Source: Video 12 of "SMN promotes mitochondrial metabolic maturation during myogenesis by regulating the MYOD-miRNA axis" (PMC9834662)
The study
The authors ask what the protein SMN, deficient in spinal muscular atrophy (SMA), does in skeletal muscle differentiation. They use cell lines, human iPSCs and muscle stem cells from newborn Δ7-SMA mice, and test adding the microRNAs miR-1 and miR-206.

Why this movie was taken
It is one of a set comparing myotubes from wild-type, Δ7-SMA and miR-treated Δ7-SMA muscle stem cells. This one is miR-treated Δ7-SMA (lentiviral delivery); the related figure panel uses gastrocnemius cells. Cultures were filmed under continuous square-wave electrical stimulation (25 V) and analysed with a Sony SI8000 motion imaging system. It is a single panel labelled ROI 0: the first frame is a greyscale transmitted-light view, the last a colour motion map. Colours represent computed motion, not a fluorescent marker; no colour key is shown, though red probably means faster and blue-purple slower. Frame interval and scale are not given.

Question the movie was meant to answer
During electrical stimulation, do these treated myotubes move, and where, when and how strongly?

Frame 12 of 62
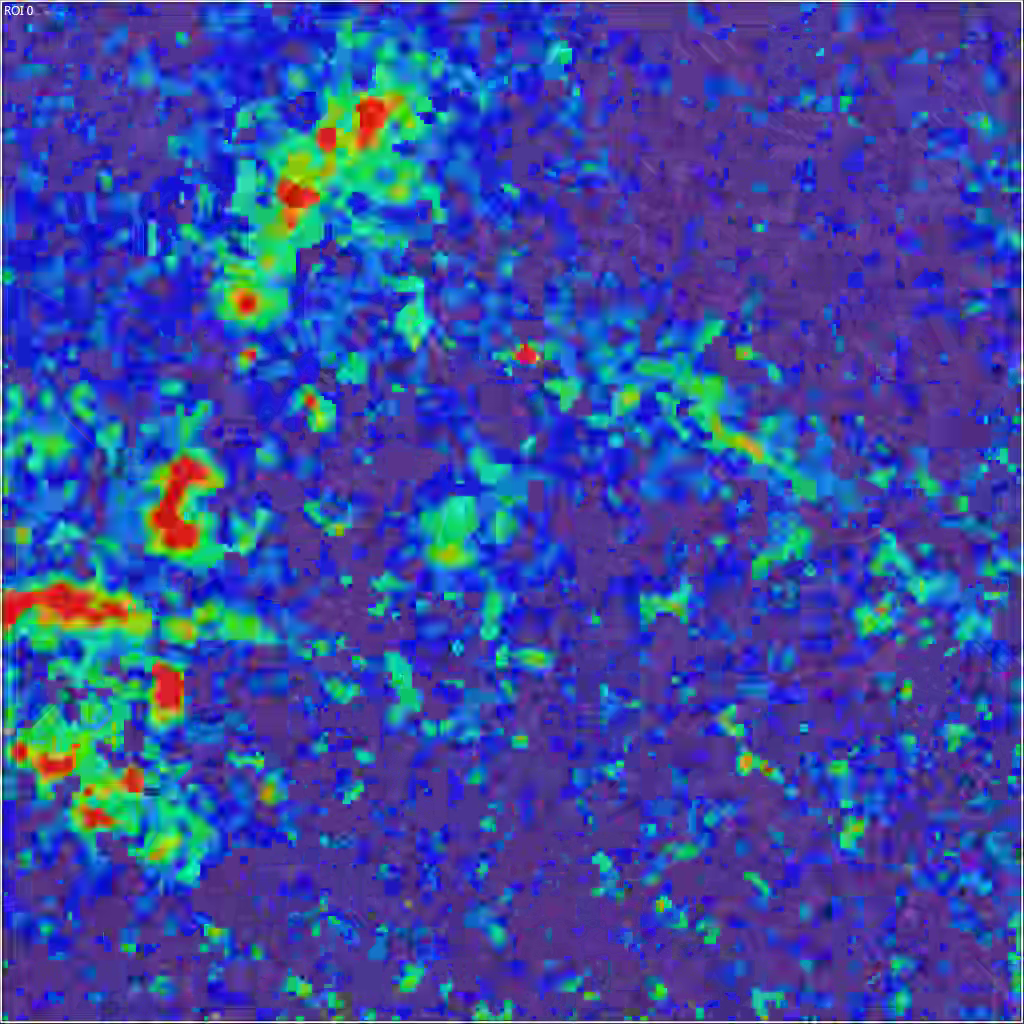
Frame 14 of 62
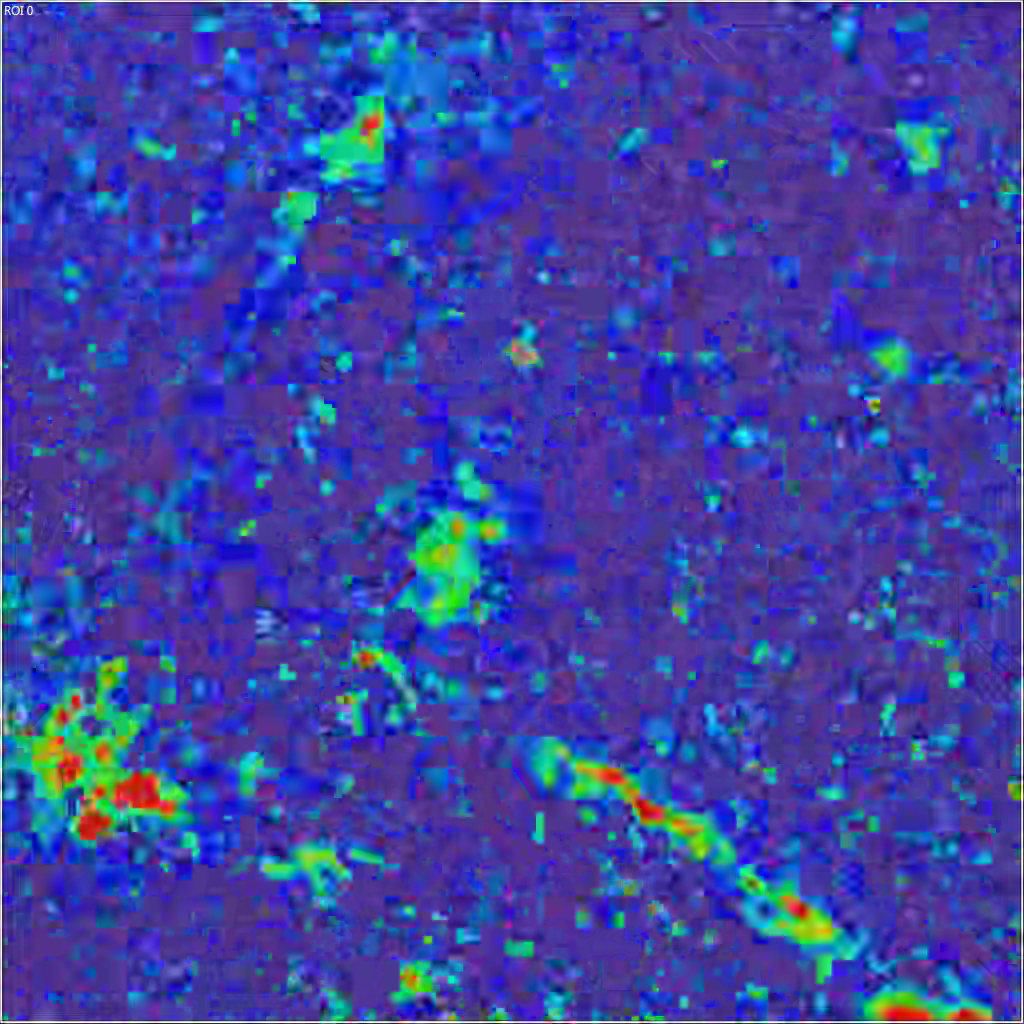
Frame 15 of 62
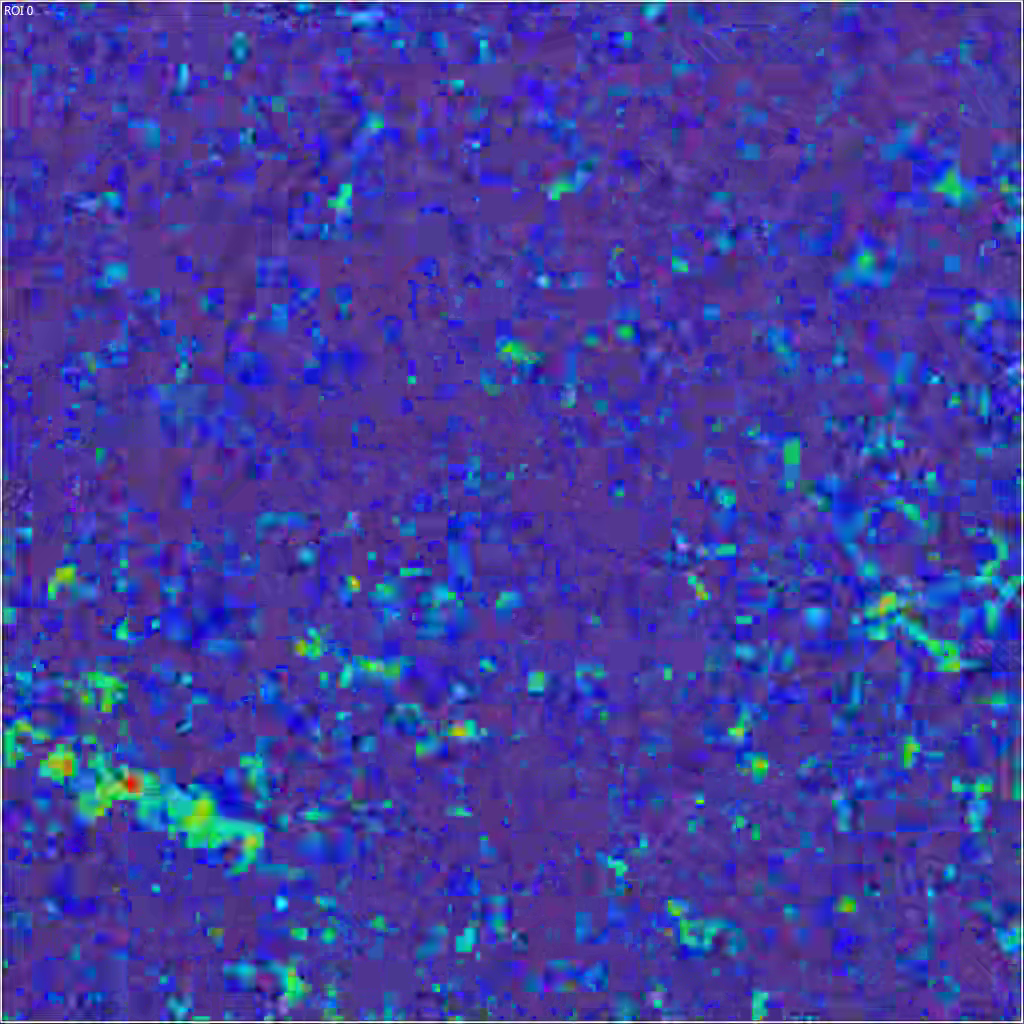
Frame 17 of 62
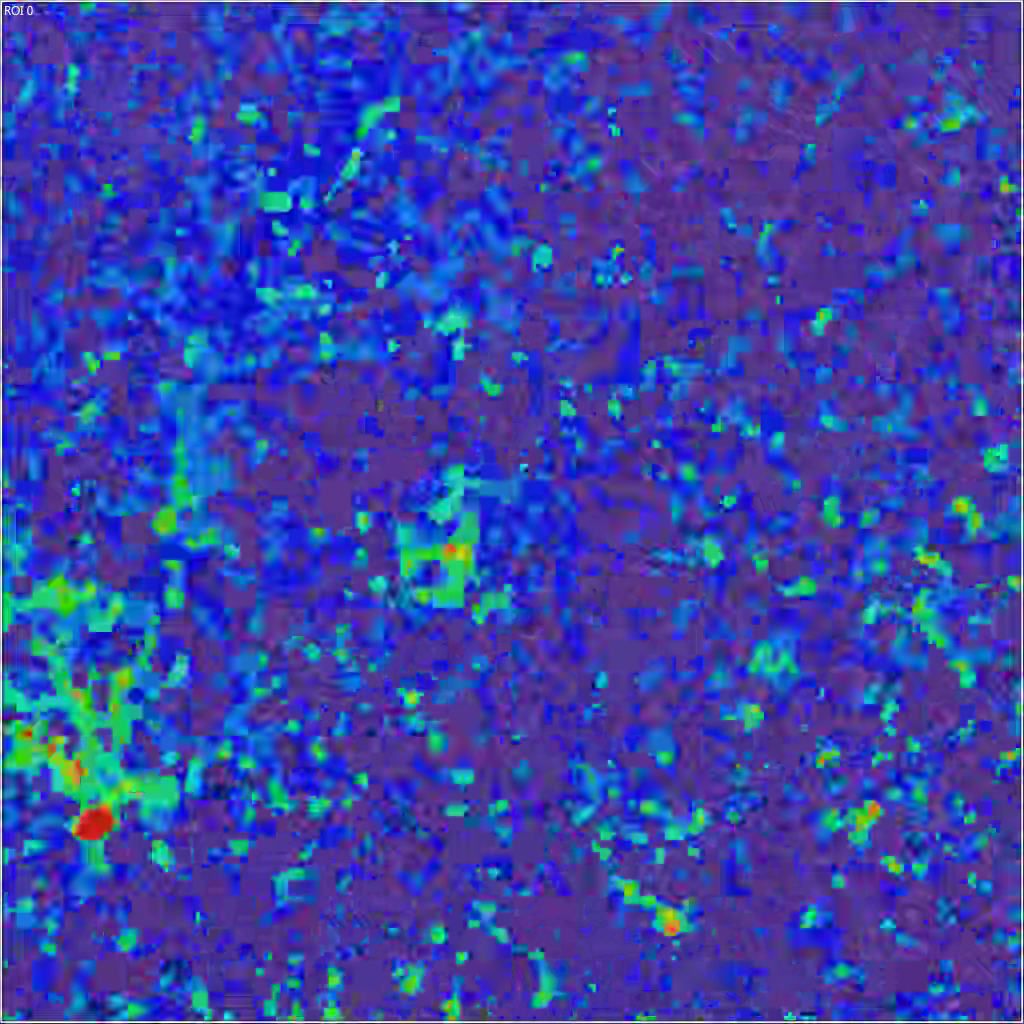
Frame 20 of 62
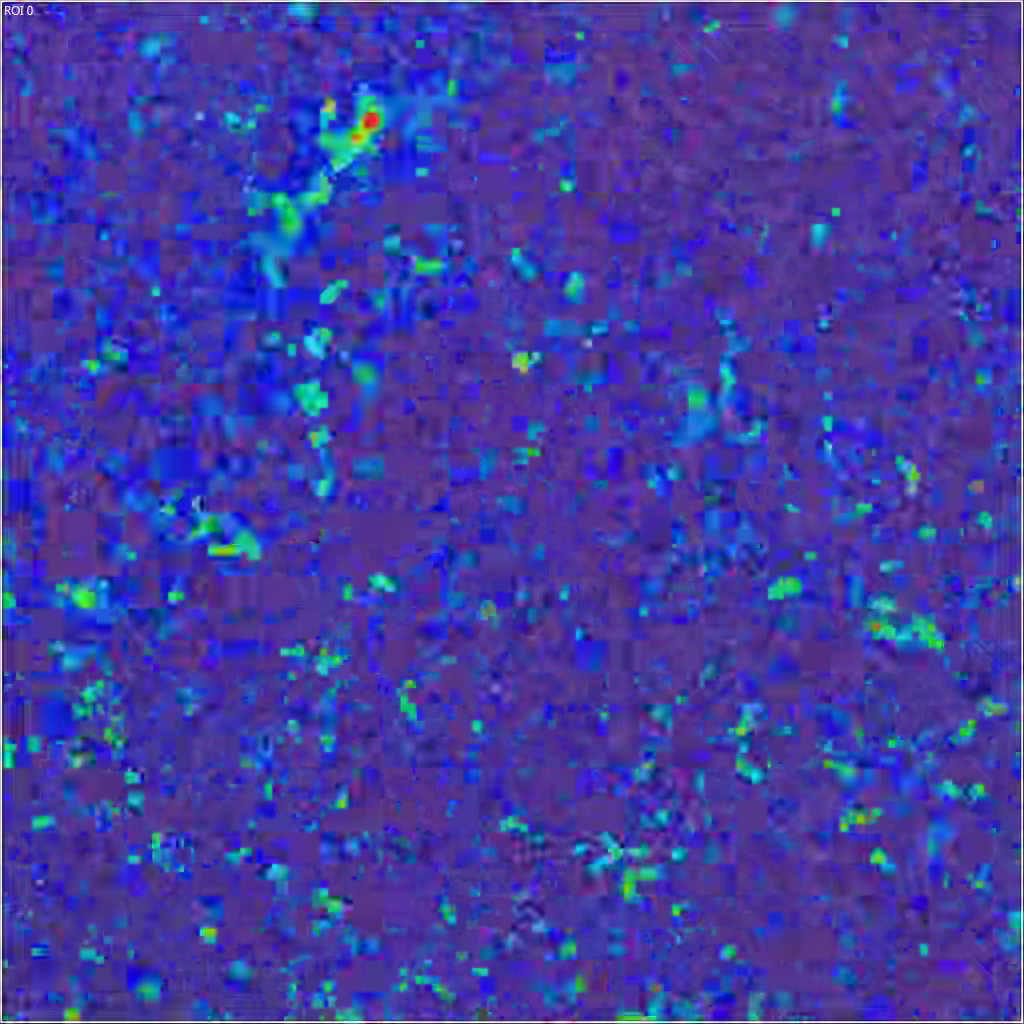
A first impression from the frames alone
Two separate latency classes of contracting myotubes, possibly excited by different phases of the stimulus. Seen: at frames 12 and 45 an early set starts together. At frames 14 and 47, as the cable slows, the lower-right diagonal and bottom-edge band start, the lower-left group quickens again and the bundle's lower end strengthens, all in the same step. Late movers are far apart with quiet cells between them, so a single travelling wave or simple tugging fits poorly. Established: field stimulation depolarises opposite sides or ends of a cell, and excitability depends on geometry, orientation and pulse polarity; some cells can fire at pulse end. Inference: the early and late sets may respond to different edges or phases of the square wave, or form slow and fast excitation-contraction classes. Orientation alone is not enough, because the right-of-centre band runs roughly parallel to the late diagonal but moves early, unless that band is passive.

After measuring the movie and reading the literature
One line of muscle cells peaks late
In one dish of electrically paced muscle cells, a diagonal line of cells reached its fastest movement one to two video frames after the main twitch in all three beats that could be followed, for a reason the movie cannot settle.

The tests that would settle the cause (a pulse marker, changed pulse width or polarity, calcium) cannot be run on these files. What can be shown is timing in one field, over three beats.

Most of the field twitches together at frames 12, 29 and 45. A thin diagonal and a band at the bottom edge then peak late: strongly at 14 and 47, weakly at 30, so in 3 of 3 testable beats. The places repeat: 18 of 23 late tiles are shared by the strong beats, against 0.5 by chance, and quiet pairs give none. The weak beat adds 6 of its 8 late tiles to the same set.

Several measurements narrow this. In the raw capture the bottom band is late in 3 of 3 beats, but the lower diagonal moves partly in the first step in 2 of 3; in the map, its upper part is already moving at frame 29. So the diagonal peaks late but does not clearly start late. The late group is not a clean second class: of 270 tiles, 133, 70, 63 and 4 peak at successive frames, with intermediate centroids. The bundle end and lower-left group move in both phases. The diagonal and bottom band lie on one line, but with a gap and opposite x motion; they may be one cell or two.

The best reading is ordinary spread in contraction timing with mechanical coupling (0.65, inference). A second stimulus event (0.15) remains open because the Methods omit pulse width, rate, polarity and frame rate. The delay is about a tenth of the cycle, perhaps 50-100 ms, which is long for a millisecond pulse but possible with a long pulse or train. Passive tugging (0.15) fits the small displacement, about 0.3 px against 1.4 for the cable.

Of four other motion maps, only miR-treated TA has a repeatable late corner, and that pair was chosen after viewing; WT TA, WT GA and untreated GA do not. No treatment claim follows.

The source paper prints both maps in Fig S7G, labelled 1.0 and 2.0 sec, and I found no discussion of timing; Fig 7 and the review history add none. The nearest opened work is polarity-dependent contraction in a fibre subset (PMC4743112); paced C2C12 myotubes are described as synchronous (PMC3534077). What remains new is small: one line, late-peaking, in one field, cause unknown.

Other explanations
(1) Second stimulus event (pulse end, reversed polarity or second pulse), about 0.15. Needed tests: pulse marker, changed pulse width, reversed polarity, calcium. None can be run from these files. For: sharp late peak in 2 of 3 beats; x reversal of the lower-left group (-0.57 then +0.24 px). Against: partly early motion of the diagonal in 2 of 3 beats; delay of about 1.5-2 of 16.5 frames is about 10% of a cycle, roughly 50 ms if Fig S7H's about 20 spikes in 10 s apply, or 100 ms at 1 Hz, long beside a 3 ms pulse such as PMC3534077 used. The true width and rate are unreported.
(2) Passive tug or recoil, about 0.15. For: lower diagonal moves about 0.3 px against 1.4 px for the cable; centroids rise from bundle end 2.15 via 2.66 to 2.9-3.0; segments move in opposite x directions. Against: thin-line speed peak along the visible strand.
(3) Travelling wave along the line, under 0.05: at 14 and 47 no progression is seen. Against that rejection: at 29-30 the upper part moves before the lower part, in 1 of 3 beats.
(4) Display or codec artefact as the whole cause, under 0.05: three beats in the map and a late bottom band in the raw file; no duplicated frames.

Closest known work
PMC4743112 (opened by passages): nearest. A 5-20% subset of cultured adult fibres contracts at alternating ends with alternating polarity, and calcium is graded with pulse duration. Same: cells in one stimulated dish differ in response to the stimulus. Different: isolated adult fibres, known polarity, local ends, no whole-cell delay. PMC3534077 (opened by passages): C2C12 myotubes at 50 V, 3 ms, 1 Hz contract immediately and in synchrony with pulses; no late subset in the passages read. PMC13394671 (abstract only): stimulation protocols vary widely. PMC5593883 (abstract only): optogenetic calcium transients in myotubes. Nine title/abstract searches showed no paper on within-field latency of paced myotubes. Left as new: only that, in one field, one collinear line peaks one to two frames late in 3 of 3 beats; no mechanism.

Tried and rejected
Pure artefact: rejected for the bottom band, less firmly for the diagonal, because the compressed raw file shows partly early motion there. Clean two-class split: not upheld (intermediate tiles). Scattered, unconnected late movers: partly rejected (two main segments collinear), but a gap and opposite x directions leave one cell or two open. Wave along the line: not seen at 14 and 47, hint at 29-30. miR-specific effect: not supported; one field per condition, 1 of 4 other maps. Folders other7, other10 and other12, not opened by this session, were not used. All 40 calls are spent, so no missing test could be added.

